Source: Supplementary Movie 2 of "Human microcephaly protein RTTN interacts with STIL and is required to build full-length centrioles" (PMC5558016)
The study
The authors remove or deplete RTTN, a centrosome-associated protein, in cultured human cells and ask what it does in making centrioles. Here the cells are hTERT-RPE1 (human retinal pigment epithelial) with both RTTN and p53 knocked out by CRISPR/Cas9; p53 is removed because RTTN-knockout RPE1 cells do not survive with it.

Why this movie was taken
To follow two centriolar proteins together in living knockout cells. The cells carry doxycycline-inducible GFP-CP110 (presumably green) and mCherry-STIL (presumably red); overlap looks yellow. Both normally join a new centriole early in its assembly. There is no DNA marker. Confocal, 100x objective, 37 °C, reconstructed from z-stacks; single panel. The printed clock runs from 00:00 to 05:05 over 62 frames; units are not printed, but hours:minutes is likely, making about 5 min per frame. No scale is given.

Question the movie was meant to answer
In cells without RTTN, how do the CP110 and STIL signals behave over time, and does their behaviour relate to the cell cycle?

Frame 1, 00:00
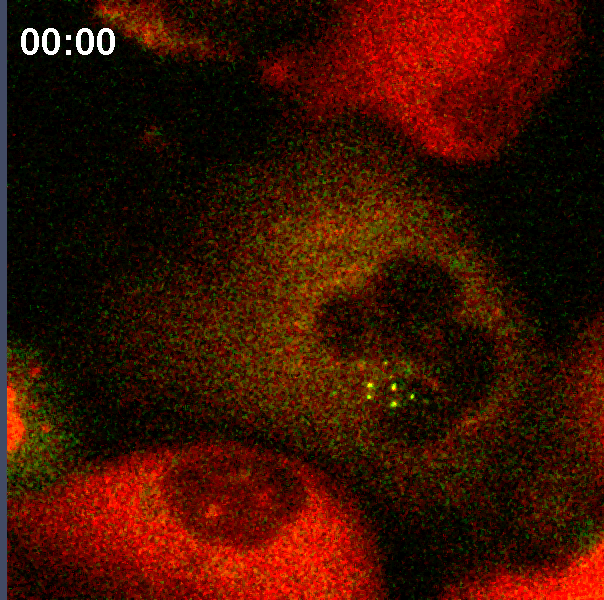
The system is the centriole assembly pathway of an RPE1 cell, running without RTTN. In normal cells, PLK4 and STIL recruit SAS-6 to build a cartwheel beside each parent centriole in S phase. CP110 caps the growing tip, and STIL leaves and is degraded around mitosis, so each centriole makes one copy per cycle. The movie asks whether structures begun without RTTN hold these two proteins together, and whether they persist or vanish as the cell cycles. Without p53, cells with faulty centrosomes can keep dividing.

The central cell is probably in interphase: it is spread out, and its cytoplasmic CP110 and STIL surround a lobed region of exclusion that fits an intact, irregular nucleus. Beside or over that nucleus, about six small foci carry both proteins, most showing clear overlap. A normal cell before mitosis would usually show STIL at just two sites, so these scattered foci suggest multiple assembly sites, perhaps formed de novo. Induced STIL could also contribute, since excess STIL amplifies centrioles in other cells. The STIL suggests S or G2, but one frame without a DNA marker cannot settle this, nor whether the foci are true centrioles. Neighbouring cells hold far more diffuse STIL, showing uneven transgene expression.

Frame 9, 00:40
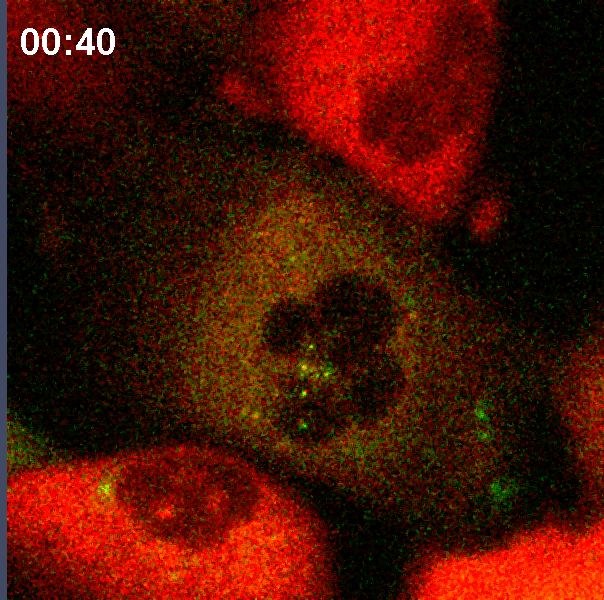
The central cell stays in interphase and keeps its CP110/STIL foci, so these assemblies survive at least 40 minutes without RTTN. Most still carry both proteins, although some look richer in CP110 by 00:40. Their apparent number varies between neighbouring frames, too noisily to show birth or loss.

The foci do not hold one arrangement. They gather between the nuclear lobes around 00:25, then spread again, with some over or near the lower lobe. This suggests loosely tethered assemblies, probably moved by microtubules and motors, rather than daughters held firmly beside parent centrioles.

The nucleus shows about four rounded compartments around a cytoplasmic centre, so it is deeply lobed or the cell has several nuclei. An earlier faulty division could explain this. The compartments keep clear boundaries, so the nuclear envelope has probably not broken down.

The lower-left neighbour gains a CP110-rich cluster beside its nucleus: barely detectable at 00:00, it is compact by 00:30 and roughly four times stronger by 00:40. CP110 may be collecting at one site there, or the cluster may have moved into the imaged depth.

The CP110 patches without STIL near the central cell's edge, visible from about 00:15, are diffuse, and their identity is uncertain.

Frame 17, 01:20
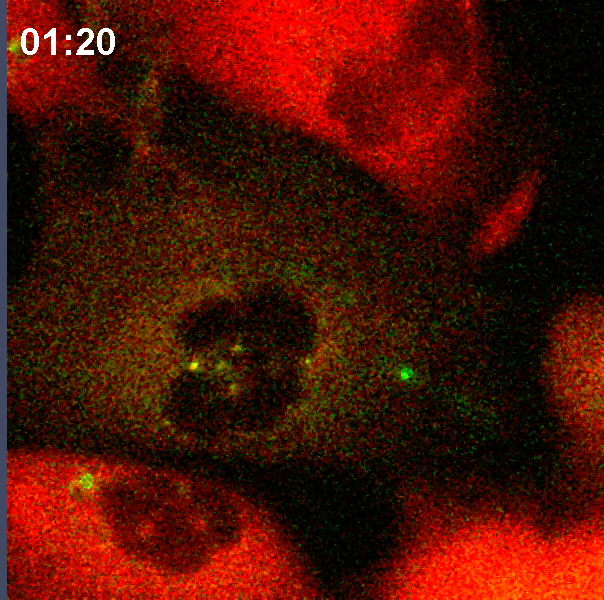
The central cell stays in interphase through 01:20 and keeps its CP110/STIL assemblies without RTTN. Its nuclear compartments still exclude both proteins and the cell spreads rather than rounding for mitosis. As the nuclear group shifts away from the right-hand neighbour, the foci travel with it and keep rearranging in and around the cleft between compartments. This fits attachment to perinuclear microtubules, which is a guess.

By 01:15–01:20 one focus stays bright in both proteins while several others are fainter. Protein loss could do this, but so could foci moving in depth, so I would not call it disassembly yet. The perinuclear haze of both proteins also thins, probably because the cell is flattening.

The CP110 patches outside the nuclear region, still lacking clear STIL, brighten by 00:55, and by 01:15 one compact focus dominates. They may be gathering or CP110-rich aggregates; centriole identity is unproven. The lower-left neighbour instead keeps a single juxtanuclear CP110-rich cluster, so arrangement varies between cells.

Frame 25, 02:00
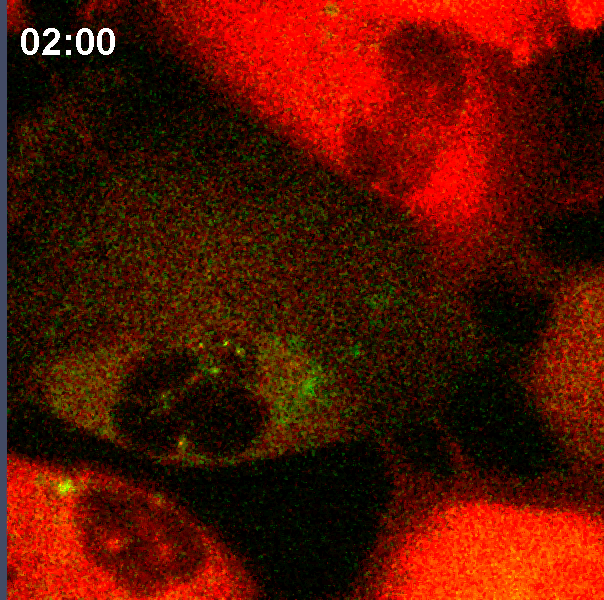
The central cell is still in interphase and keeps at least half a dozen CP110/STIL assemblies. Several are bright again at 01:25–01:35, so the fading noted at 01:15–01:20 was probably movement in depth rather than disassembly. They gather in the central cleft, then scatter by 01:45, and by 02:00 lie along the upper nuclear rim, within the cleft and at the lower edge. Without RTTN, then, these assemblies persist for two hours but do not stay in a single centrosome-like cluster.

The nuclear compartments turn and regroup as they move toward the lower-left neighbour, still excluding both proteins, so nuclear envelope breakdown remains unlikely. Perinuclear signal strengthens again, probably because cytoplasm thickens there.

The outlying CP110-rich focus approaches the nucleus, mostly by 01:40, then travels with it while loosening into a hazy patch. Inward transport on microtubules is plausible, and the loosening favours an aggregate or vesicle cluster over a compact centriole. The lower-left neighbour keeps its cluster.

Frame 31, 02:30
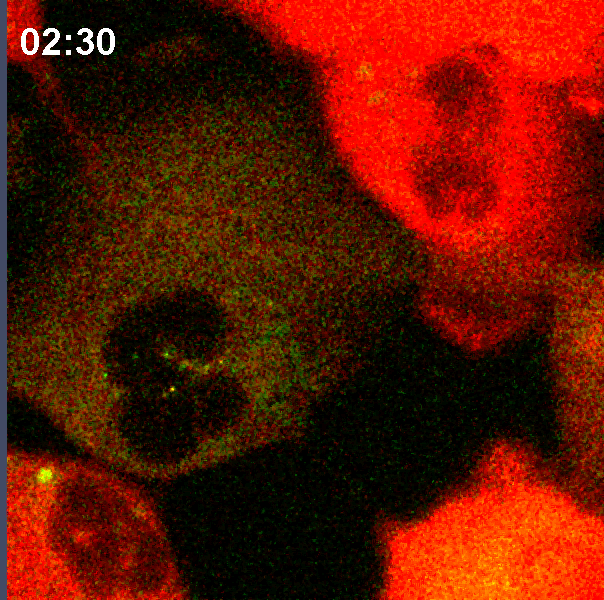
The central cell remains in interphase, and its CP110/STIL assemblies now collect in the cytoplasmic cleft between nuclear compartments. Foci spread along the upper nuclear rim and lower edge at 02:00 form a loose row across the cleft by 02:10–02:15, and most stay there through 02:30, with a few still outlying. Both proteins still overlap in the brighter ones, so assemblies made without RTTN have kept STIL for two and a half hours. Microtubule motors probably draw them inward, though the turning nuclear compartments could also carry or confine them; foci have gathered here before and scattered again.

The cell withdraws its margin on the side facing the right-hand neighbours, widening the gap there, and its diffuse cytoplasmic signal becomes more even. This could be ordinary migration or early pre-mitotic retraction, but the compartments still exclude both proteins sharply, so mitosis is not yet evident.

The CP110-rich patch beside the nucleus fades into a diffuse haze, further weakening the case for a centriole. The lower-left neighbour's single cluster persists.

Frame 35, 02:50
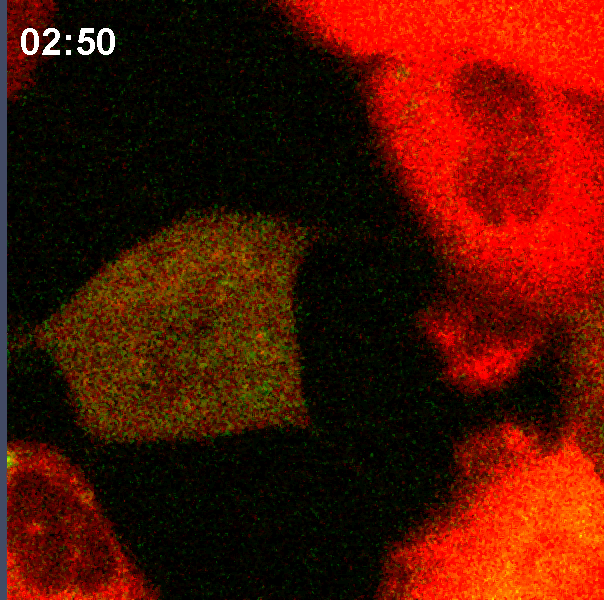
The central cell enters mitosis, and its CP110/STIL foci disappear from view as the nuclear envelope opens. The cell pulls in its margins from 02:35 and is compact, with tapered attachments at its corners, by 02:50, so the retraction noted at 02:30 was probably pre-mitotic.

The nuclear compartments hold only about a quarter of the cytoplasmic level of either protein at 02:40. By 02:45 STIL there reaches roughly three-quarters or more of its cytoplasmic level, while CP110 is as strongly excluded as before; by 02:50 CP110 has entered too and the boundaries are nearly gone. A simple leak is therefore a doubtful reading of the first step, since STIL is not the smaller protein. STIL may be imported as the cell enters mitosis, or CP110 may be held back in larger complexes, before the envelope opens fully.

The foci still sit in the cleft at 02:40, are faint at 02:45, and cannot be picked out at 02:50. In normal cells CDK1 drives STIL off centrioles around this stage (PMC5833631), but CP110 seems to go too, suggesting these assemblies come apart without RTTN. Diffuse protein remains, arguing against wholesale degradation, although thicker, brighter cytoplasm could hide weak foci. The neighbours with visible nuclei still partly exclude the proteins, and the lower-left cell keeps its cluster.

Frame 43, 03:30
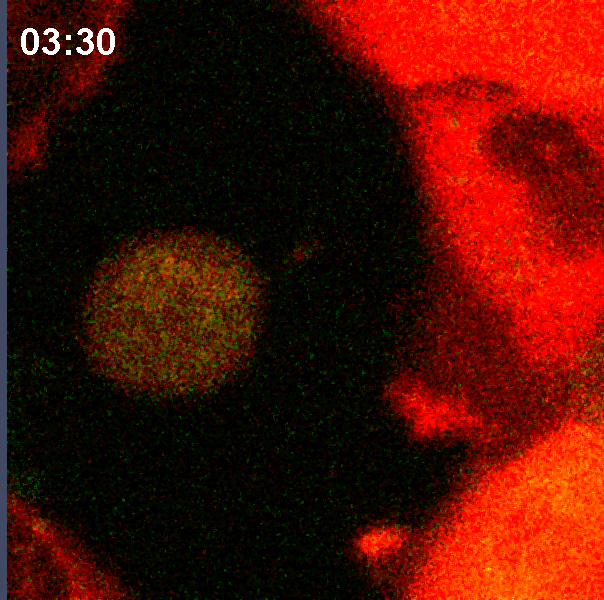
The central cell completes mitotic rounding and then stays in mitosis, with no CP110/STIL assemblies visible. It loses its corner attachments by 03:05–03:15 and is nearly spherical by 03:25, leaving a thin retraction fibre toward the right-hand neighbours that shrinks to a faint remnant. Cortical actomyosin tension and osmotic swelling usually drive this rounding.

Both proteins remain diffuse throughout the cell with no nuclear exclusion, confirming envelope breakdown. No focus reappears in 40 minutes, so brief movement in depth is now a poor explanation for the loss; the assemblies probably came apart, although weak remnants could still be hidden. Diffuse CP110 and STIL persist, favouring release over bulk degradation.

No furrow forms. RPE1 cells usually reach anaphase within about half an hour, so this mitosis looks slow, perhaps because the spindle is assembling without functional centrosomes; the spindle itself is unlabelled.

The right-hand neighbour spreads a thin, ruffling lamella toward the vacated space, and the lower-left neighbour's cluster leaves view.

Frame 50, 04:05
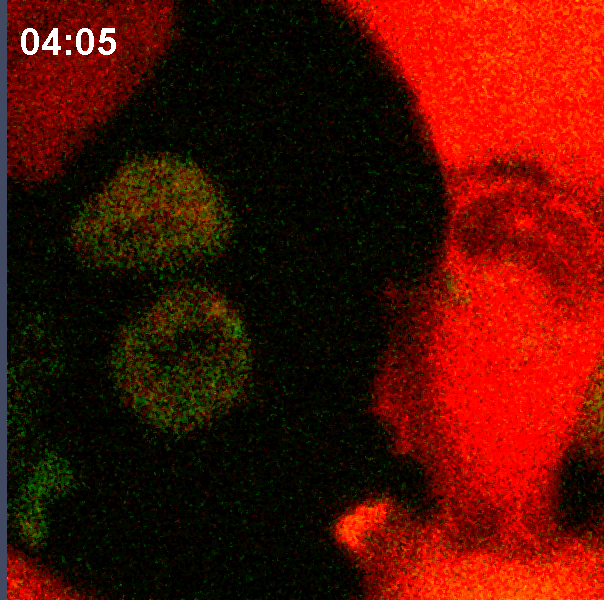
The central cell leaves mitosis by furrowing into two daughters, with no CP110/STIL foci visible up to the split. It stays round through 03:50, with a slightly dimmer centre that may be the chromosomes or spindle. After only a subtle change of outline at 03:55, it is pinched into two by 04:00, joined by a narrow neck that is barely detectable at 04:05. Anaphase and furrowing thus fit within about 5–10 minutes, after over an hour with the envelope open. The delay probably reflects slow spindle assembly and checkpoint satisfaction: cells without centrosomes also lengthen the time before anaphase, but not anaphase and cytokinesis (PMC11296703).

The lower daughter's centre now excludes both proteins, suggesting its nucleus is re-forming; the upper daughter's is less clear.

STIL begins to fall as the cell furrows: its mean signal drops by about a third between 03:55 and 04:05 while CP110 stays level. Thinning would dim both, so this fits selective STIL loss at mitotic exit, which in other human cells is driven by APC/C (PMC5833631). The upper daughter keeps more STIL than the lower.

A hazy patch at the edge of the lower daughter nearest its sister is CP110-rich at 04:00 and carries both proteins by 04:05. It is broader and weaker than the interphase foci, so it could be a remnant or an aggregate rather than a new assembly.

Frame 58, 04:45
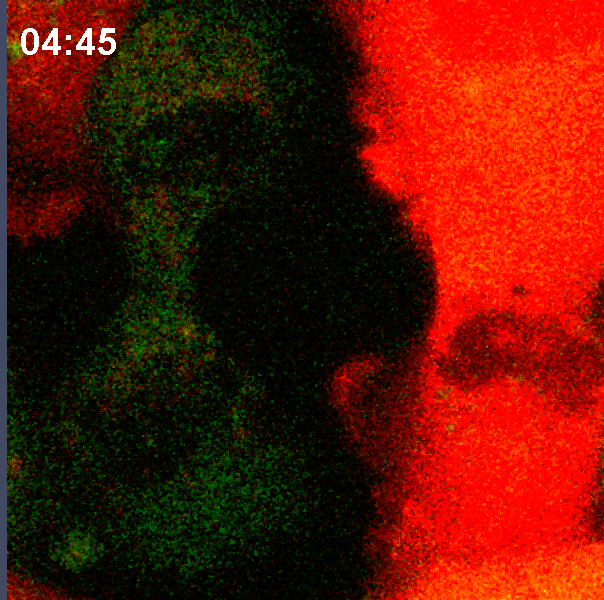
The two daughters leave mitosis, rebuild their nuclei and spread, still without a restored set of compact CP110/STIL foci. Both cells exclude the two proteins from a central region by 04:10, so nuclear envelopes have re-formed. The upper daughter's narrow slit-like exclusion widens by 04:30–04:45, as expected when chromatin decondenses and nuclear import swells a new nucleus.

The daughters flatten and push thin protrusions away from each other from 04:10–04:20, then move apart, leaving a cytoplasmic link that lengthens by 04:40–04:45. Abscission is not shown, and the link could be an intercellular bridge or two tails meeting at a midbody.

The daughters lose STIL selectively: between 04:05 and 04:45 its mean signal falls by roughly 70%, against about 20% for CP110. Flattening should dim both, so it cannot explain the difference; STIL degradation at mitotic exit is the likelier cause. What STIL remains lies mainly near the nuclei and in the link.

The lower daughter keeps its patch of both proteins, which stays on the side facing its sister and sits near the base of the link by 04:35–04:45. It is weaker and hazier than the interphase foci, so it may be a remnant or aggregate, but it shows that not every double-positive site is gone. The upper daughter shows a weak CP110-rich speck beside its nucleus from about 04:30, without clear STIL.

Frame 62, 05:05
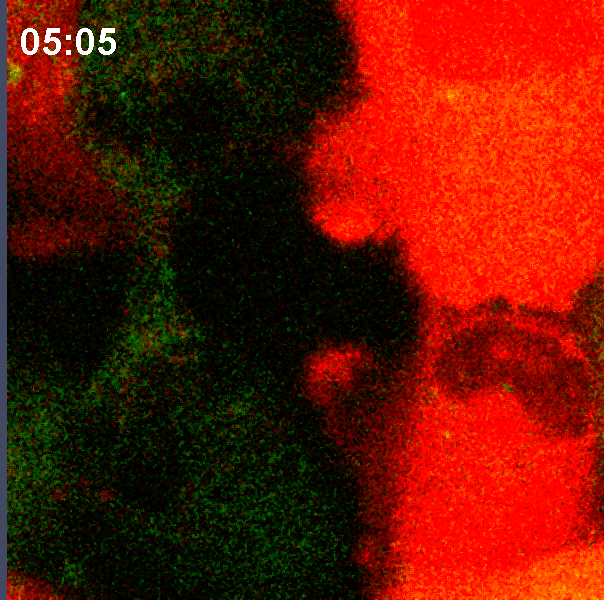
The two daughters continue into early G1, spreading without rebuilding the set of CP110/STIL assemblies lost at mitotic entry. CP110 dims gradually, probably mainly as they flatten, and STIL stays low. The link between them narrows but still holds protein at 05:05, so abscission is not shown.

The upper daughter keeps its weak CP110-rich speck beside its nucleus, without clear STIL. It could be a CP110 remnant or an aggregate. The lower daughter keeps its patch of both proteins near the base of the link, weak at 04:55, sharpest at 05:00 and fainter again at 05:05. One weak site is far from the half dozen bright foci of the mother, but a surviving remnant or an early new assembly cannot be excluded.

Neighbouring cells still show small foci with both proteins, so imaging failure alone is unlikely to explain the loss. The right-hand neighbour pushes a ruffling lobe into the vacated space, probably by actin-driven protrusion.

In this one cell, the assemblies made without RTTN last through observed interphase but nearly all are lost at mitosis, suggesting they are unstable. The movie ends about an hour after division. In cells with RTTN, STIL returns to centrioles only about 2–5 h after mitotic exit (PMC6777370), so new assemblies would not yet be expected.

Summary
Centriole assembly normally begins when PLK4, STIL and SAS-6 build a cartwheel beside a parent centriole and CP110 caps the growing tip. STIL leaves around mitosis, while the new centriole persists. Without RTTN, the central RPE1 cell still forms about half a dozen foci carrying CP110 and STIL. From 00:00 to 02:40 these persist through observed interphase, moving around and between lobed nuclear compartments, so they are stable for hours but not held in one centrosome-like cluster.

The cell begins retracting at 02:35. STIL fills the nuclear compartments by 02:45 and CP110 enters by 02:50, just as the foci fade and disappear, while diffuse protein remains. The cell rounds by about 03:25, stays in mitosis, and furrows into two between 03:55 and 04:00. The daughters re-form nuclei by about 04:10, then spread while still linked. From furrowing to 04:45 their STIL falls by well over half while CP110 changes little, so STIL is lost selectively. By 05:05 no set of bright double-positive foci has returned; one weak patch with both proteins remains in the lower daughter. Most foci probably came apart at mitotic entry.

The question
The movie answers partly. In this one cell, CP110 and STIL stay together in foci through interphase (00:00–02:40), fade at 02:45 and are lost by 02:50, as the nuclear envelope opens. The bright foci stay absent through division (04:00) and early G1; only a weak CP110-rich speck in the upper daughter and a hazy double-positive patch in the lower one, followed from 04:05, are seen. Their behaviour therefore follows the cell cycle. STIL normally leaves centrioles in mitosis; losing CP110 too is what suggests an unstable structure. The companion movie of another RTTN-knockout cell agrees: its CP110 foci last until its chromosomes spread out after prophase, then vanish within about ten minutes and do not clearly return. Later work on these knockout cells describes amplified primitive procentriole bodies with STIL and SAS-6 but without later-joining proteins (PMC8229632), a likely identity for the foci. That study saw CEP120-containing bodies at abnormal spindle poles in mitosis, so some material may survive without visible CP110. Neither movie has a control cell with RTTN, so they cannot show that RTTN loss is the cause. Weak remnants could also be hidden by brighter mitotic cytoplasm.

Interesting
Slow but two-way division: about 70 minutes pass between envelope opening and furrowing, and a mother with lobed or multiple nuclei still makes two daughters. The companion knockout cell takes about three hours. Acentrosomal or abnormal spindles could explain the delay, and an earlier faulty division the nucleus. The timing is fairly certain, the causes are not. Tubulin and DNA markers, RTTN rescue and checkpoint inhibition would test this.

STIL before CP110 in the nucleus: at 02:45 STIL nearly fills the nuclear compartments while CP110 exclusion is unchanged. STIL is not the smaller protein, so import of STIL or retention of CP110 in larger complexes fits better than a simple leak. The difference is clear but rests on one frame. Faster imaging with inert tracers of different sizes, a lamin marker and import inhibition would distinguish these.

Futile cycle: human cells lacking delta- or epsilon-tubulin, TEDC1 or TEDC2 also make centrioles in S phase that break up in mitosis (PMC11896610), whereas de novo centrioles of control cells survive it. The RTTN-knockout foci may share that fate, which is a guess here. Following one lineage through the next S phase, with correlative electron microscopy and SAS-6 labelling, would test it. Before mitosis the foci roam, gathering in the nuclear cleft and scattering; brief nocodazole or dynein inhibition would test transport.

